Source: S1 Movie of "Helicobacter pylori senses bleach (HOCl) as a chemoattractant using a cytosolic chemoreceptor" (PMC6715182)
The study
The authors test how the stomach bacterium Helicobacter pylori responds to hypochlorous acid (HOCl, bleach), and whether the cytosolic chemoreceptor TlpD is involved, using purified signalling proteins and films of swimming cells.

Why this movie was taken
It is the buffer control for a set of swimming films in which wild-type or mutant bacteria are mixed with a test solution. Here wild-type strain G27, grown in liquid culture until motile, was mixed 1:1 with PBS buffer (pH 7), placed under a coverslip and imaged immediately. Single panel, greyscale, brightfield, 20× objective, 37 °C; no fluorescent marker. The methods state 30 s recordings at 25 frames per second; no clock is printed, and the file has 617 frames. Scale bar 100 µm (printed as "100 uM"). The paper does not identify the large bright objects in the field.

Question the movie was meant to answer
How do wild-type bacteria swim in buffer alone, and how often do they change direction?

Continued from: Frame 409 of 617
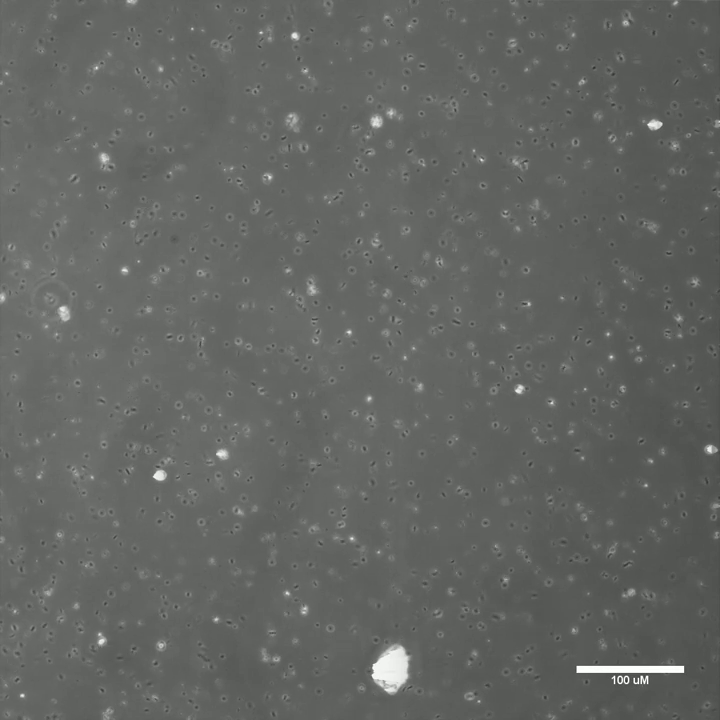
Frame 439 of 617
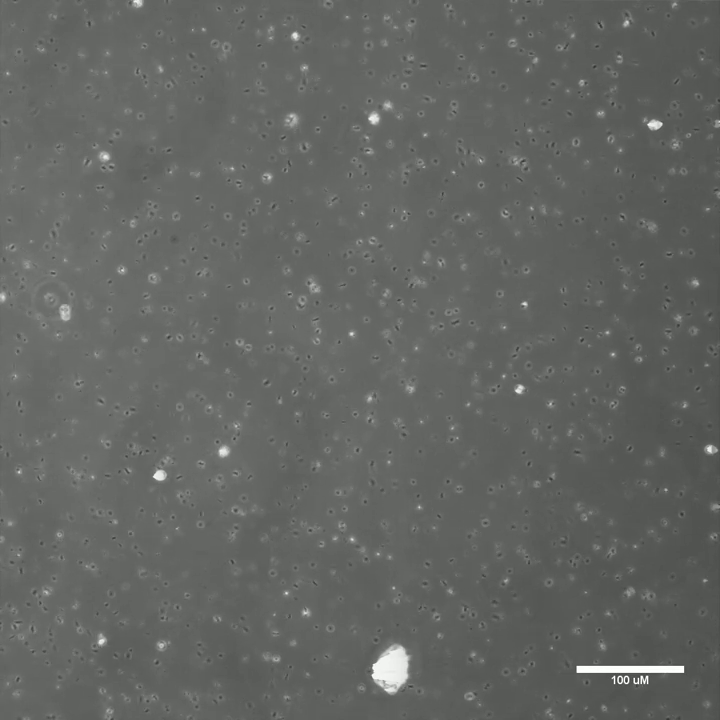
The wild-type cells keep swimming in buffer among settled neighbours, evenly spread and with no collective response to PBS. One rod advances, reverses near frame 413, backs along its own axis about 11 µm and reverses again near frame 427, so one cell switches twice within the interval. A horizontal rod and a slanted rod in the upper half keep both place and angle while small cells come and go around them, again fitting attachment to the glass.

One ringed clump creeps about 9 µm at a fairly steady pace, while a compact body roughly 100 µm away stays fixed and a small bright spot between 50 and 100 µm away edges about 3 µm the opposite way. Steady towing by attached bacteria or a local eddy fits better than one shove or a uniform current. Two neighbouring clumps shift in a similar direction but unequally, about 4 and 8 µm, so they are probably not rigidly joined.

A diffuse group of spots fades into a few separate faint ones; its cells may be dispersing or leaving focus.

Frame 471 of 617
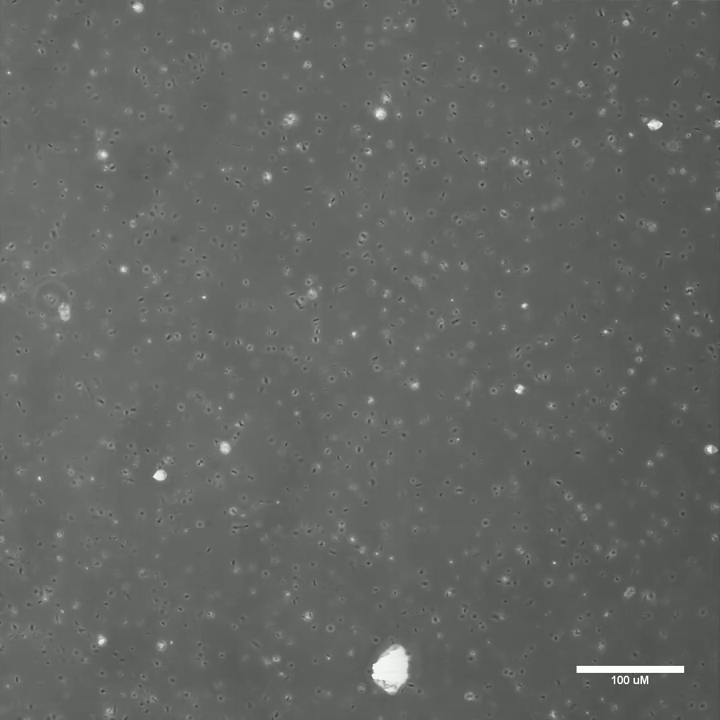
The wild-type cells keep swimming in buffer among settled neighbours, evenly spread and with no collective response to PBS. One slanted rod makes a long straight run, stops near frame 449, and then retraces about 15 µm with its body still lying along the path, as a reversal of flagellar rotation would produce. A stack of nearly horizontal rods near mid-field keeps its places and angles, as expected for attachment to the glass.

Two clumps about 18 µm apart now separate local pushing from shared flow. The brighter one creeps sideways first and turns toward the other's heading only late, ending about 7 µm away, while its fainter neighbour moves steadily in nearly one direction by a similar distance. Early on, different forces must act on them, probably from attached or colliding bacteria; late on, one eddy could carry both. Another loose clump shifts about 5–6 µm in a similar direction to the brighter one, but one between them in the field creeps roughly 6 µm the opposite way, and compact bodies stay fixed, so one uniform current still fails.

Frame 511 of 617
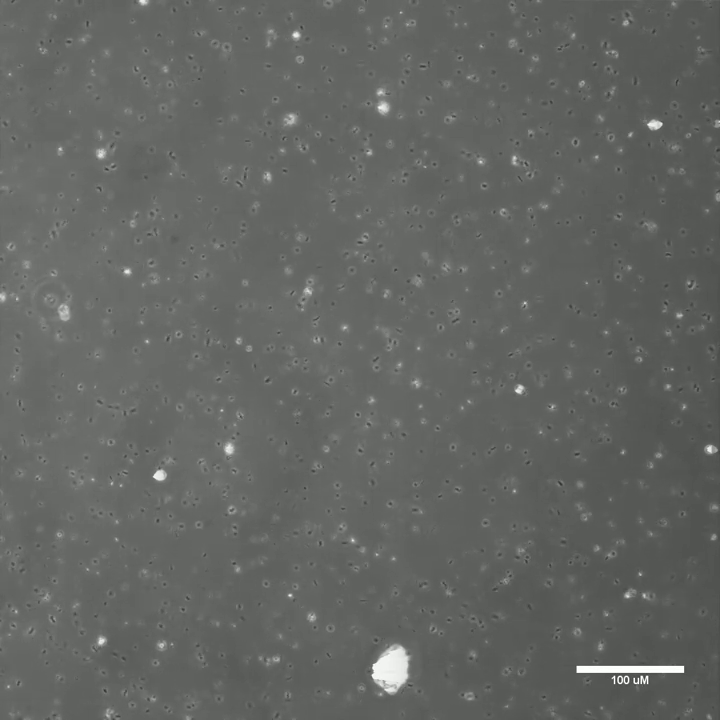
The wild-type cells keep swimming in buffer among settled neighbours, evenly spread and with no collective response to PBS. One cell moves about 6 µm, turns back near frame 483 and returns about 7 µm on nearly the same line. A slanted rod below a mid-field group holds place and angle while rods near it change, again fitting attachment to the glass.

The same two neighbouring clumps advance together, each about 7 µm in all, but late on they shift sideways in opposite directions, so the line joining them swings around. A small eddy turning the pair, or bacteria pushing each differently, could do this; one straight current could not. Another clump barely moves until late, then shifts about 4 µm and changes outline, while a compact body nearby stays fixed. Two more loose clumps creep similarly in that direction and another goes the opposite way, so local forces still fit best.

A bright spot dims and becomes ringed in place, probably a small body tilting or changing depth.

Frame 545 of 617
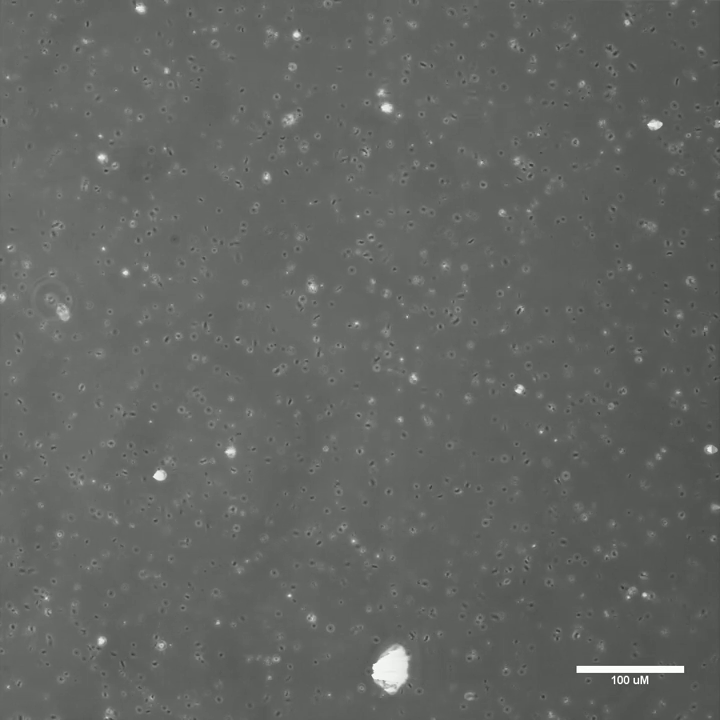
The wild-type cells keep swimming in buffer among settled neighbours, evenly spread and with no collective response to PBS. One rod runs about 15 µm, reverses near frame 521 and backs up about 6–9 µm along its own axis without swinging its body round, again the mark of a motor switch. A ringed cell and a short slanted row of bright spots below mid-field hold position.

Two loose mid-field clumps, about 130 µm apart, stay nearly still for the first half of the interval and then move about 6 µm each. One steps mostly at once and ends brighter and more compact; the other advances more gradually. Their timing is similar, but their headings differ by about 70°, so separate pushes from bacteria fit at least as well as a passing eddy. A third clump instead shifts about 3 µm mostly early, then stays put while its outline turns pointed, probably by rotating. A compact body about 70 µm from it stays fixed, so one current carrying all loose material still fails.

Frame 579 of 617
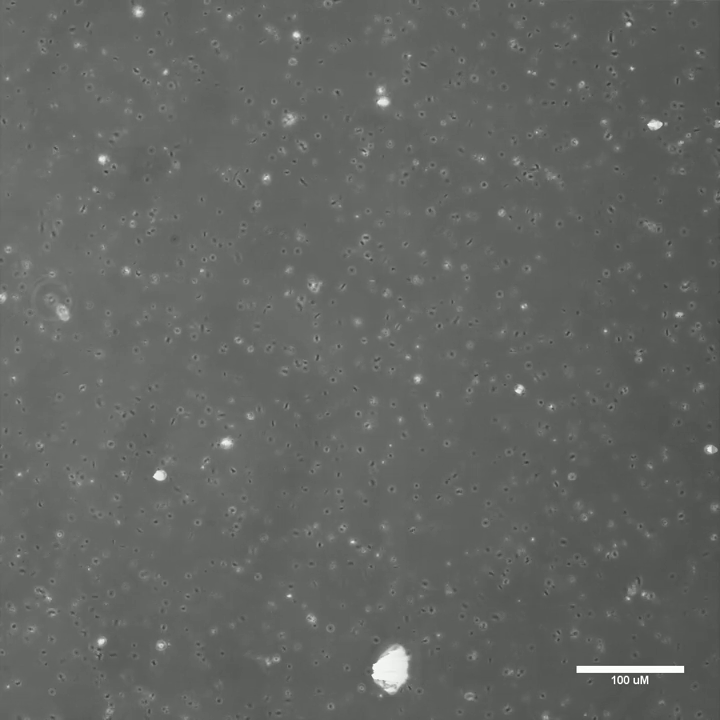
The wild-type cells keep swimming in buffer, evenly spread and with no collective response to PBS. One cell runs about 23 µm, passing right over or under a settled ringed cell, pauses around frames 563–571 and then swims back past it for more than 10 µm. The ringed cell stays put, so the swimmer moves under its own power at another depth. Elsewhere a rod near mid-field holds place and slant at first, then shifts about 4 µm and becomes a compact bright spot. It has probably tipped toward the optical axis, as a loosely tethered cell could, though another cell may have taken its place.

A loose group of faint cells draws roughly 10 µm closer to a settled group of rods and becomes sharper. It is probably moving toward the focal plane as well as sideways, so this closeness does not show attraction.

One clump creeps about 10 µm, mostly later in the interval, while a compact body about 65 µm away stays fixed. Another holds still, then moves about 6 µm and flattens in outline; its fainter neighbour moves only about 2 µm. Unequal pushing by bacteria or rotation fits this better than shared flow.

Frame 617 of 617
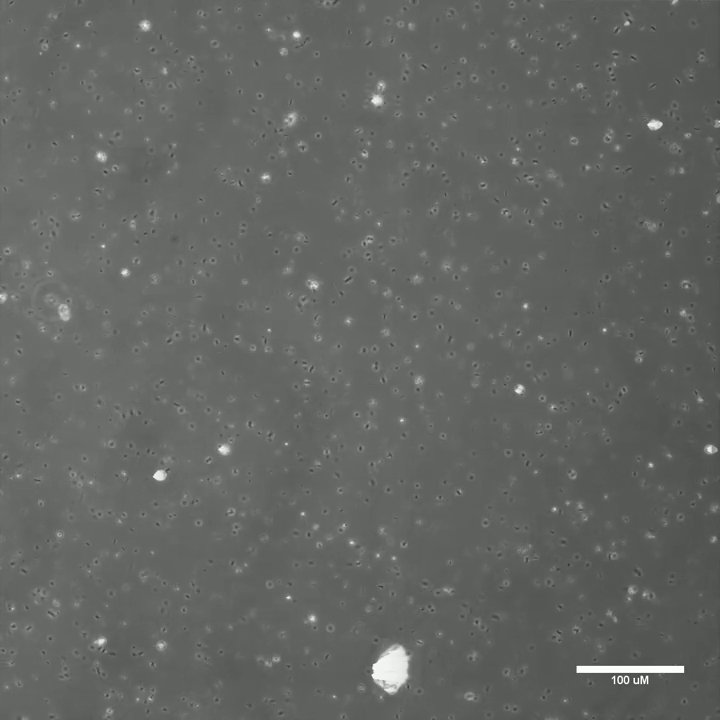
The wild-type cells are still swimming and reversing in buffer at the end of the recording, evenly spread among settled neighbours, so PBS has provoked no visible gathering, dispersal or arrest. One upright rod slides about 7 µm along its own axis, then slides back as far from about frame 599, keeping nearly the same angle throughout. Reversals this late fit continued basal CheA–CheY output, although the film reports only the swimming.

The loose clumps still move independently. One travels about 13 µm, fairly steadily after a brief pause. Another stays put for roughly half the interval, shifts about 7 µm, then stops, while a compact body about 70 µm away never moves. Two neighbouring clumps slip in different directions, about 5 µm each. Brownian motion would be too weak for bodies this large, so bacterial pushing or swimmer-stirred eddies remain likeliest. A mid-field clump alternates between diffuse and bright with little net travel, probably rocking on an attachment.

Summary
These wild-type *H. pylori* remain an evenly spread, partly motile population in PBS, and the swimmers run and reverse throughout. Known from other work: polar flagella drive swimming, chemoreceptors including TlpD set CheA activity, and CheA's product CheY-P promotes the motor switching that reverses a cell; reversing cells mostly retrace their paths [PMC7834020]. With no HOCl or imposed gradient, this film should reflect basal signalling.

Clear out-and-back swimming appears in every interval, for example a rod backing up along its own axis in frames 1–25 and a cell retracing its path past a settled neighbour in frames 547–583. Many other cells hold place, probably attached to the glass. No gathering or dispersal is visible. Fewer directed runs can be followed in the last sixth of the film than in the first, by about a quarter, but the number fluctuates and cells also leave focus.

Loose clumps drift, stop, turn and sometimes reverse course, while compact bodies, including the largest, stay fixed. Whole-field flow or stage drift therefore cannot explain all the motion; bacterial pushing or local eddies probably contribute.

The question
The movie answers the question, apart from absolute time. Wild-type cells in buffer swim in directed runs of typically about 1.8 µm per distinct frame. If the film lasts about 25 s, that is roughly 20 µm/s, but its true timing is uncertain.

They change direction often. Counting turns sharper than 120° between two runs of nearly 5 µm or more gives about 220 turns, roughly one per 24 distinct frames of followed swimming, or one per 2 s on the same assumed timing. This is a lower bound, because shorter legs and cells leaving focus are missed; a published buffer control gives a reversal frequency of about 1.4, presumably per second [PMC7834020]. Most of these turns exceed 150°, as reversals should. The same count in the companion film of *cheA* cells in the same buffer finds only four, about 25-fold fewer per followed frame, so the turns depend on CheA signalling rather than on flow or mistaken identity. Tilting rods, such as the long slanted body in frames 285–317, are not counted as reversals.

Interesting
1. Loose clumps move far more than Brownian motion should allow. One travels nearly 60 µm in bursts, mainly in frames 45–63 and 297–345, and then almost stops; another reverses course between frames 157 and 439. Swimmers may tow them or stir the fluid, as in other active bacterial suspensions. Confidence is moderate: local flow remains possible. Inert beads mixed with motile, motor-paralysed or killed cells would test this.

2. A bright clump and its fainter neighbour close from about 39 to 14 µm apart by frame 511 and stay close to the end, and the line joining them swings round. Both can be followed continuously until then, so the approach is real. It could be early aggregation, a connecting strand or a shared eddy; confidence in any one cause is low. Longer high-magnification imaging with membrane and DNA stains could distinguish these.

3. Some settled rods keep their angle, whereas others swing in place. A horizontal rod stays within about 15° for some 250 frames, then pivots by about 25° around frame 257 without leaving its spot. This suggests tethering at one point by an adhesin or flagellum. Confidence is moderate for attachment, low for mechanism. Adhesin mutants, passivated glass and flagellar labelling would test it.

